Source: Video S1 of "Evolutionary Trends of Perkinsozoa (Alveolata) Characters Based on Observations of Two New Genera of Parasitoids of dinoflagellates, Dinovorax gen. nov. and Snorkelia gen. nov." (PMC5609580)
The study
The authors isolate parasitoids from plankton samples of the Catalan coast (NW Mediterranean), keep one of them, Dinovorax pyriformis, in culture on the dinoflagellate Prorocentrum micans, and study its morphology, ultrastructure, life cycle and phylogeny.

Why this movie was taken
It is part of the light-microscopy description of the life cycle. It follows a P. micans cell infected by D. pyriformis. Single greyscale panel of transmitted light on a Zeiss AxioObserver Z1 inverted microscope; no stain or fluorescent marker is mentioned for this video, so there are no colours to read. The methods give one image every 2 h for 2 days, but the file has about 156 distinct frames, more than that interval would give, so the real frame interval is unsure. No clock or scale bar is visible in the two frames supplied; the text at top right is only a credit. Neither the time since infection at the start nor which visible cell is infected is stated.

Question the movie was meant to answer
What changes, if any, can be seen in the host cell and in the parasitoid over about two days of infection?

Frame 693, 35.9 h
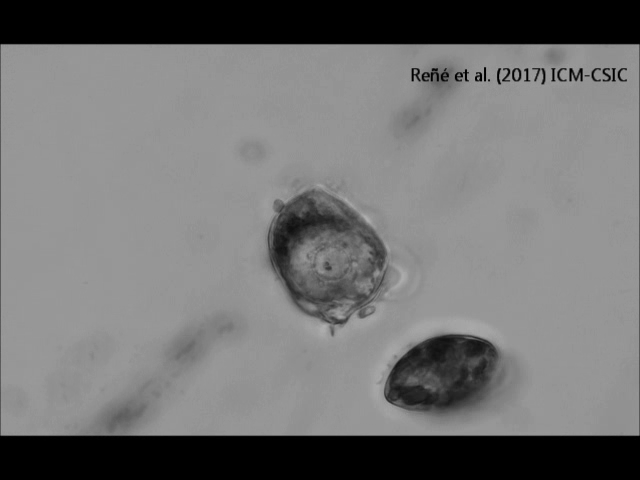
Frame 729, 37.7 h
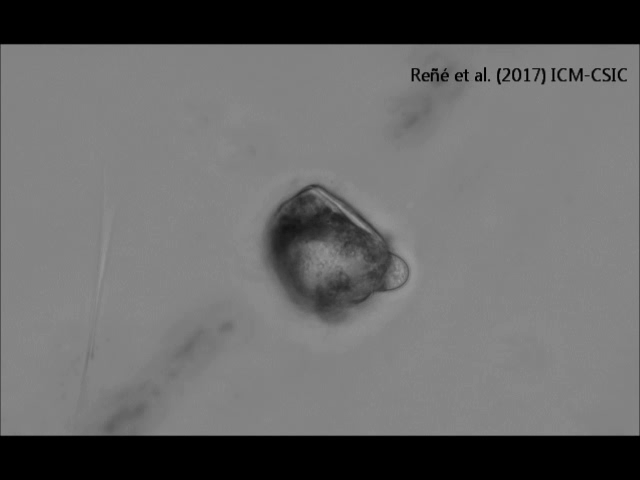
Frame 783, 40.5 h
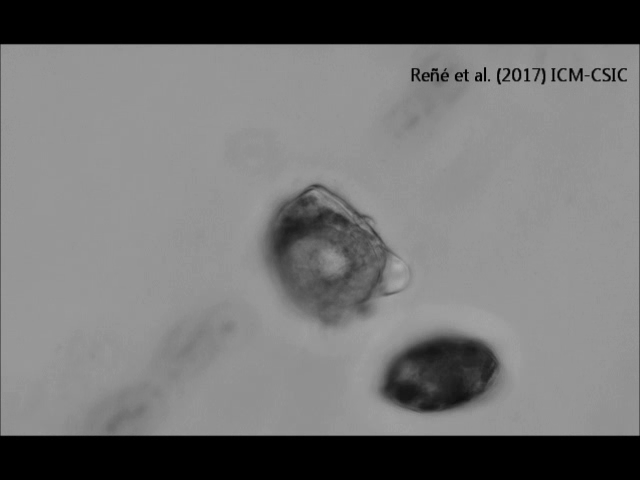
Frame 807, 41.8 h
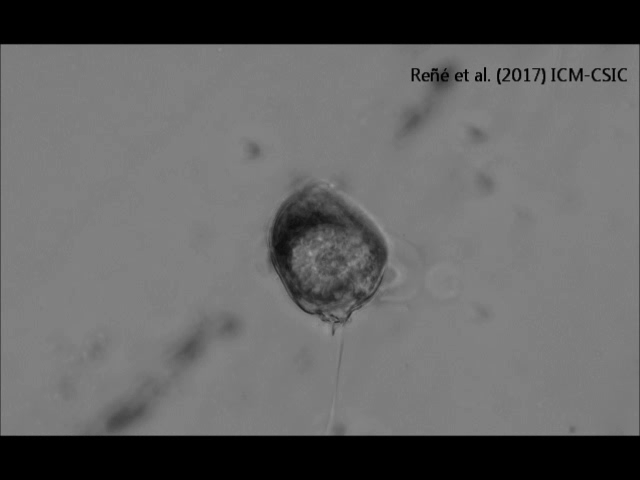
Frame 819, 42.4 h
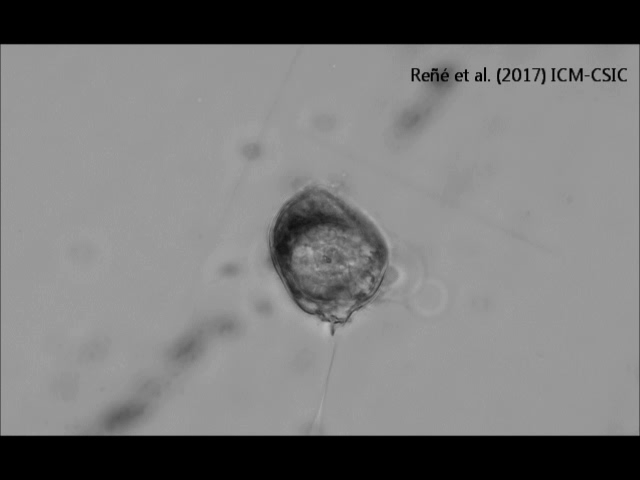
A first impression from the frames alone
The discharge-tube wall seems to be moulded on the parasitoid's own cytoplasm, which then withdraws and leaves a rigid clear cap. Frames: a smooth corner becomes a bump and then a rounded dome full of granules continuous with the parasitoid (37.1 to 39.1 h). At 39.3 h it turns clear in one step, yet the cap keeps its tapered outline to 41.1 h. Fine lines parallel to the flank appear inside it. The first plane shows the dome lose its brightness at the matching moment, so this is not only focus. Inference: the wall is laid down within about two hours of outgrowth, stiffens, and the cytoplasm then detaches. The tube would be an empty mould long before any zoospore uses it.

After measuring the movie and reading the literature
Parasite empties its exit tube before spores form
In the one infected cell filmed, the parasite pushes out a tube filled with its own cytoplasm and then draws the cytoplasm back, leaving an empty tube of nearly unchanged shape before its spores form, as the authors themselves describe.

Three parts of the claim could not be tested here: when the wall is laid down, whether it is stiff, and whether the cytoplasm moulds it. What follows concerns one tube in one cell.

Dinovorax pyriformis consumes a dinoflagellate from within and then makes an exit tube for its zoospores. The first reader saw the tube filled with parasite cytoplasm, then suddenly clear, with its shape kept.

That observation is real. In the second focal plane the dome grows fast and slows, with outline shifts of 7.6, 4.6, 2.2, 1.2 and 0.2 px per step from 717 to 747. It is granular to 753. At 759 the granules are gone: internal texture falls from 7-10 to about 3.3. The outline differs by about 1 px rms. Landmarks away from the dome barely change across that step, although the wall line had already faded at 753 and a slight focus drift follows. The segment is a replay at a lag of 90 frames, and in the first plane the dome loses its bright spot at the matching step, 669. These are two views of one event. Without the replay, the tube stays empty for 24 steps until the sporangium empties between 903 and 909, about 8 h on a clock that cannot be trusted.

The best explanation is ordinary germ-tube formation followed by retraction of the protoplast. Whether retraction starts a wider rearrangement is unclear: the bright centre shrinks over about four steps in the second plane, but not clearly in the first, and a radial-symmetry score went the other way. A rigid wall is not shown, since a closed sac at equal pressure would also hold its shape.

The source paper already states the sequence: once the germ-tube is formed, the cytoplasm retracts and leaves the tube empty during successive stages, and zoospores then differentiate. Figure 1f shows the forming tube and 1h, 1j and 1l clear tubes. In TEM, 3g shows a tube filled with cytoplasm and a nucleus, and 4c and 4f show walled, nearly empty tubes beside the contents. The electron microscopy the first reader asked for is thus partly in print; cells fixed just before and after clearing are not.

Related species show parts of this: Maranthos nigrum retracts from an intact wall without a tube, and Perkinsus olseni makes an early, plugged discharge tube. Video S2 cannot test the event.

What is left as new is only the abruptness of clearing and the kept outline, in one cell. The substance is already reported.

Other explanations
1. Focus change. For: small focus drift, 753 differs in wall contrast. Against: independent landmarks barely change across 753>759 and the other plane changes at the matching step. About 2%.
2. Dome filled by a clear vacuole with cytoplasm still lining the wall. For: a thin lining is below resolution. Against: later-stage TEM shows the tube lumen outside the protoplast (Fig 4c, 4f). About 3%.
3. Membrane bleb without wall. Against: TEM wall at tube and tip; open tubes hold shape in SEM. Under 2%.
4. Contents expelled through the tip. For: a free bright bead lies outside at several steps from 765. Against: tip outline closed and unchanged; loose particles come and go throughout. About 2%.

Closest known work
Nearest: PMC5609580 (opened, the source), same species, same sequence and same conclusion that the tube is empty before zoospores form. Left as new: only the one-step clearing and the kept outline, in 1 cell.
PMC8375308 (opened, passages): Maranthos nigrum sporont cytoplasm retracts from an intact wall during zoospore formation; no tube.
PMC7398310 (opened, passages): Perkinsus olseni discharge tube forms early, stays plugged, disintegrates before release; retraction not described in the passages read.
PMC8667275 (keywords only): nothing relevant outside references. Tuberlatum coatsi (Jeon and Park 2019), known only from its title there, not opened.

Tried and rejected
Focus change as the cause: rejected. Radial-symmetry score in plane 1: went against a rounding of the protoplast, 0.63 at 663 to 0.17-0.33 at 675-699. Lumen area by connected component was invalid at 711-717 and from 771 (wrong region); redone in a fixed box: plane 2 shrinks, plane 1 does not clearly. Outline at 753 invalid. Earlier estimate of about 12 h empty was wrong because it counted the replay; corrected to 24 steps. Video S2 as a repeat: wrong stage, too coarse.

